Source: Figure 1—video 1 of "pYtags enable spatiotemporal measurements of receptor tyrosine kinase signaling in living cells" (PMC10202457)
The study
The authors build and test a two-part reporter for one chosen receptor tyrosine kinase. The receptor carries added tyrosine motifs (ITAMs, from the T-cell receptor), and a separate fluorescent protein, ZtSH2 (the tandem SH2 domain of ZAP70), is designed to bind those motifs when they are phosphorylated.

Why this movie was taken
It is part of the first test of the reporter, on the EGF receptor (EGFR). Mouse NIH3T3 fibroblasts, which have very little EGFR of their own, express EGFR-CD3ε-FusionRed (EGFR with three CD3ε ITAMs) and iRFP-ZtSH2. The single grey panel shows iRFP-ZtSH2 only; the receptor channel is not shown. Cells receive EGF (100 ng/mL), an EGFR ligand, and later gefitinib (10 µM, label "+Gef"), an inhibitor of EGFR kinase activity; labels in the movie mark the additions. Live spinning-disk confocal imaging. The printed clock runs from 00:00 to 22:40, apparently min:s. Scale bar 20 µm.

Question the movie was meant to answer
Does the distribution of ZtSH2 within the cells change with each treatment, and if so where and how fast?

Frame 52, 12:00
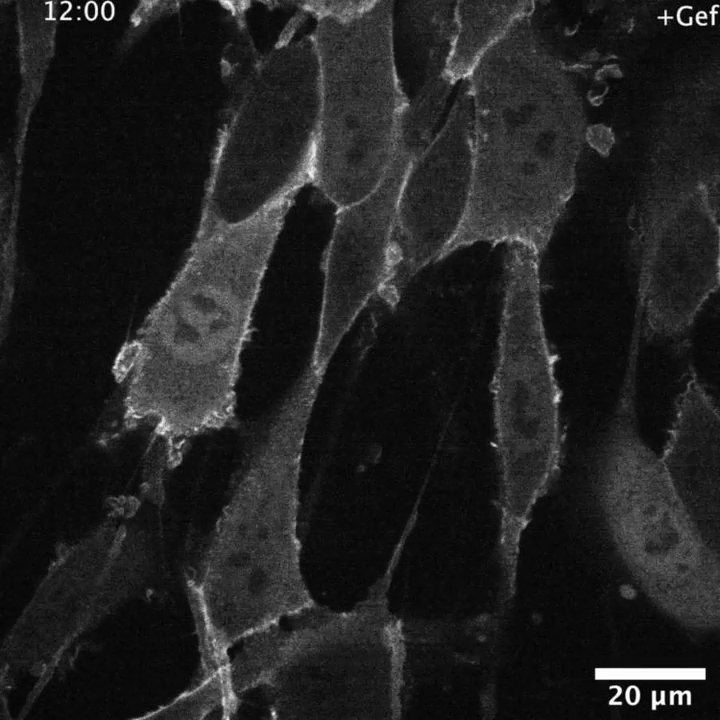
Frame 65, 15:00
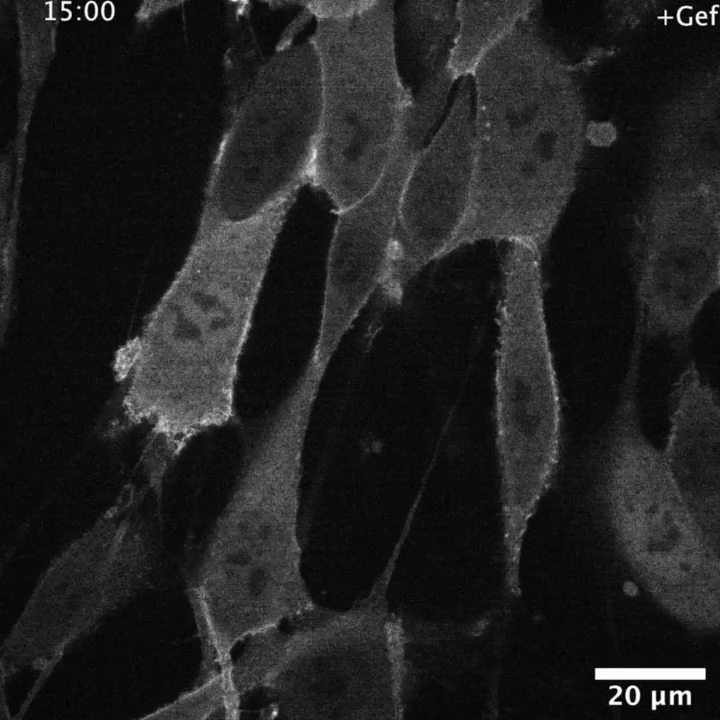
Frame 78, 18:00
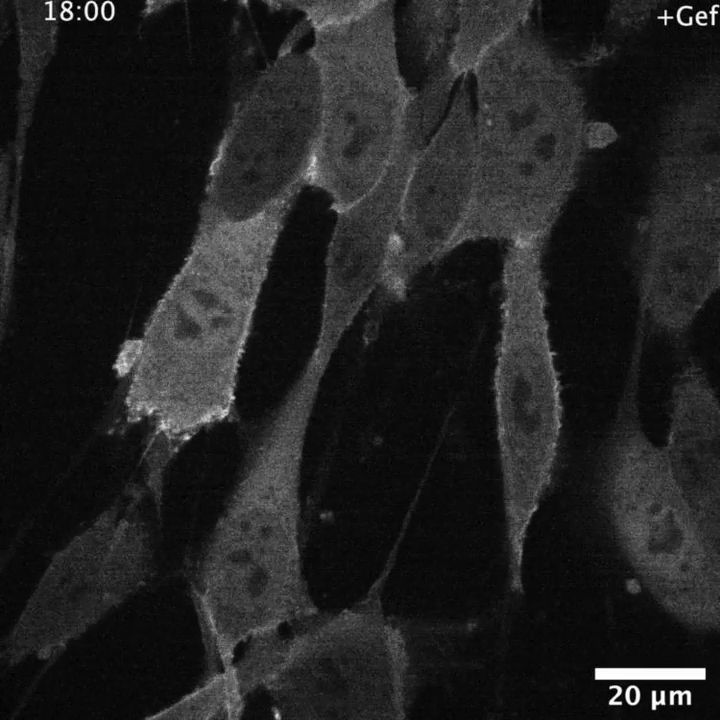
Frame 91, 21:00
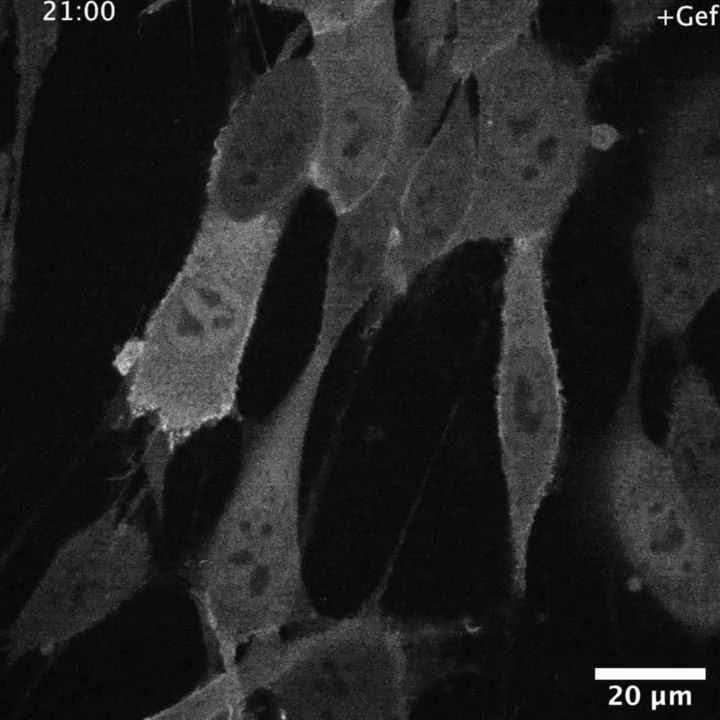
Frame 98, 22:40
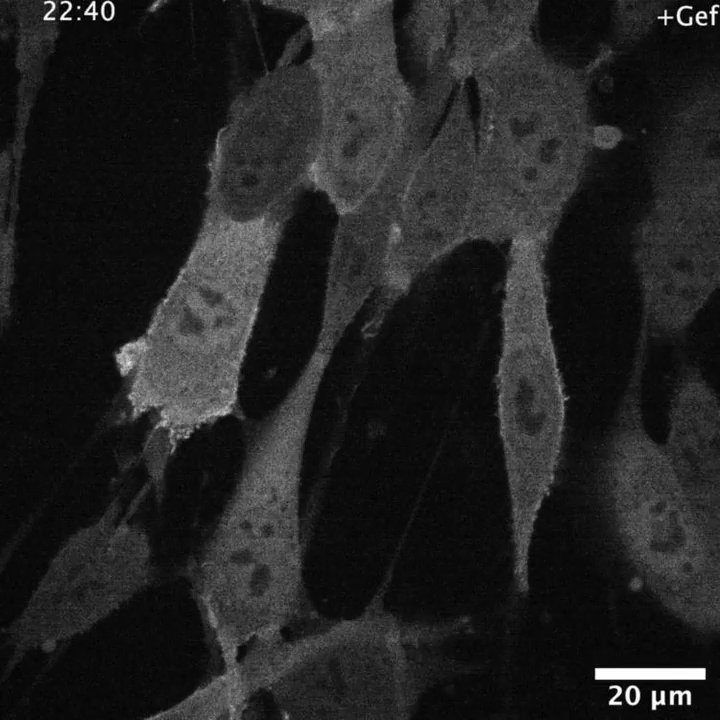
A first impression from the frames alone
Nucleus-to-cytoplasm balance stays inverted after membrane release has nearly finished. Seen: before EGF most nuclei are as bright as or brighter than their cytoplasm. They drain during about ten minutes of EGF. After eleven minutes of gefitinib several still sit below a refilled cytoplasm, although the cytoplasm has been near plateau since about 21:00. The oval nucleus next to the rich cell ends as a clear dark oval. Established: proteins of this size cross nuclear pores slowly. Inference: slow entry may suffice, but drainage over a comparable time was substantial, so simple symmetric exchange should be tested against the data. Alternatives are a remaining cytoplasmic tether (unresolved endosomal ITAMs or soluble phosphoproteins) or a nuclear transport change caused by EGF signalling. If there is a tether, part of the signal read as free cytosolic reporter is still bound.

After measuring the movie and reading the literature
Reporter re-enters nuclei slowly after receptor shut-off
When the receptor is switched off, the sensor returns to the cell body first and seeps back into the nucleus over many minutes, in all eight responding cells of this one movie, so nuclei look too dark for a while.

What would settle this, bleaching the nucleus or filming a longer washout, does not exist here, and no other supplied movie has gefitinib. The first reader's strict test, one identical constant in every cell, was not passed. The explanation below is therefore inference from one movie and eight cells.

Seen: EGF captures the reporter at the membrane. The cytoplasm empties within about two minutes; the nucleus takes the whole ten minutes to fall. With gefitinib the cytoplasm refills first and the nucleus follows. In 8 of 8 responding cells the nucleus-to-cytoplasm ratio ends 15-31% below its starting value, while a non-responder stays steady.

Two parts of the first description need correcting. The balance is clearly inverted in 1 of 8 cells; three are borderline and four at or above 1. The 'dark oval nucleus' is the whole dim cell seen against a bright neighbour; its true nucleus nearly matches its own cytoplasm. All eight nuclei were still brightening when filming ended, and membrane release was incomplete in two cells.

Is slow exchange enough? Instant exchange with a bound cytoplasmic share fails in 8 of 8 cells, while slow exchange, corrected for bound reporter overlapping thin cytoplasm, fits 8 of 8, with half-times of about 4-8 min. One cell, the dim one, is fitted by a single constant without correction.

Evidence against a tidy picture: without the correction, one constant fails in most cells. Refill/drain ratios run from 0.7 to 2.0, and differ from one by both cytoplasm measures in 3 of 8 cells, two faster and one slower. Constants fitted to drainage alone predict refill only roughly: five cells refill faster than predicted, very much so in the rich cell; two (wedge, oval) refill slightly slower by both measures. What is absent is a general slowing of return, which a hidden tether would produce. A bound residue remains credible in the spindle and rich cells, whose edges stay bright, and possible in a few others; it is near zero in four cells that lag equally.

A transport change caused by EGF is unlikely. In another movie VISH2, lacking its motif, keeps its nuclear ratio within 6% in 8 of 8 cells while ZtSH2 leaves the same nuclei, though only over about five minutes.

The paper plots cytosolic clearance only; no nuclear trace or comment was found. An opened opto-release study reports and models the same nuclear lag for other proteins. Only this instance and its rough rate are new: nuclear ZtSH2 acts as a slow reservoir here.

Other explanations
1. Residual binding outside the nucleus (membrane, endosomes, soluble phosphoproteins). About 35% as a minor contributor, about 8% as main cause. For: in spindle and rich the edges stay bright, cytoplasm is 73-83% refilled and the fitted bound share is 28-30% and 13-16%; lower and wedge 7-11%; wedge and oval refill slightly slower than predicted. Against: the share is -4 to 5% in 4 of 8 cells that lag as well (big, oval, top, dim), and a tether with fast exchange fails in 8 of 8. The paper shows gefitinib clearing endosomal ZtSH2 quickly (Fig 2C,D).
2. EGF-induced change in nuclear transport. About 6%. For: EGF raises CapG shuttling (PMC11455965, abstract only); 3 of 8 cells are significantly asymmetric by both measures, in mixed directions. Against: VISH2 N/C is flat in 8 of 8 EGF-treated cells, for about 5 min only and not in gefitinib.
3. Gefitinib effect on transport. About 3%. The one non-responder keeps its N/C through gefitinib; no drug-only control.
4. Focus drift, bleaching or flattening. About 5% as main cause. A small focus step at gefitinib (non-responder nucleus 63 -> 59) is too small.
5. Contrast with a bright neighbour. Explains the dim cell's 'dark oval' only.

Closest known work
Nearest, PMC8313864 (opened): light-released fluorescent proteins sequestered on mitochondria. Same: after release and re-binding the nucleus rises and falls much more slowly than the cytoplasm, attributed to slow nuclear entry and exit and fitted with import and export constants. Differs: mitochondrial anchor, light. Left as new: only the instance, ZtSH2 with a receptor kinase and inhibitor, and an estimated half-time of about 4-8 min in 8 cells.
PMC9437005 (opened): passive pore passage slows with size; 40-60 kDa often cited as threshold. Simulation.
PMC11455965 (abstract only): EGF raises CapG nuclear shuttling; supports rival 2.
PMC10202457 (source, opened): cytosolic reversal only.
Other searches gave no nearer case.

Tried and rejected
Raw one- and two-constant fits with uncorrected cytoplasm: poor in thin cells. At the nuclear minimum N/C was 0.54-0.95 of its starting ratio, which looked like a tether; it is mildest in the dim cell's patch (0.95) and worst for the lower and wedge cells beside membrane (0.54-0.62), so edge contamination is the likelier reading, not proof. Fast exchange plus tether: fails in 8 of 8. Strict identity of drain and refill in every cell: rejected by the data in 3 of 8 by both measures. Drain-only prediction: drain data alone do not fix k and the contamination share well, so it is a weak test. Non-responder ring drifted off the cell (38 -> 23 -> 35) and was discarded for hand patches.

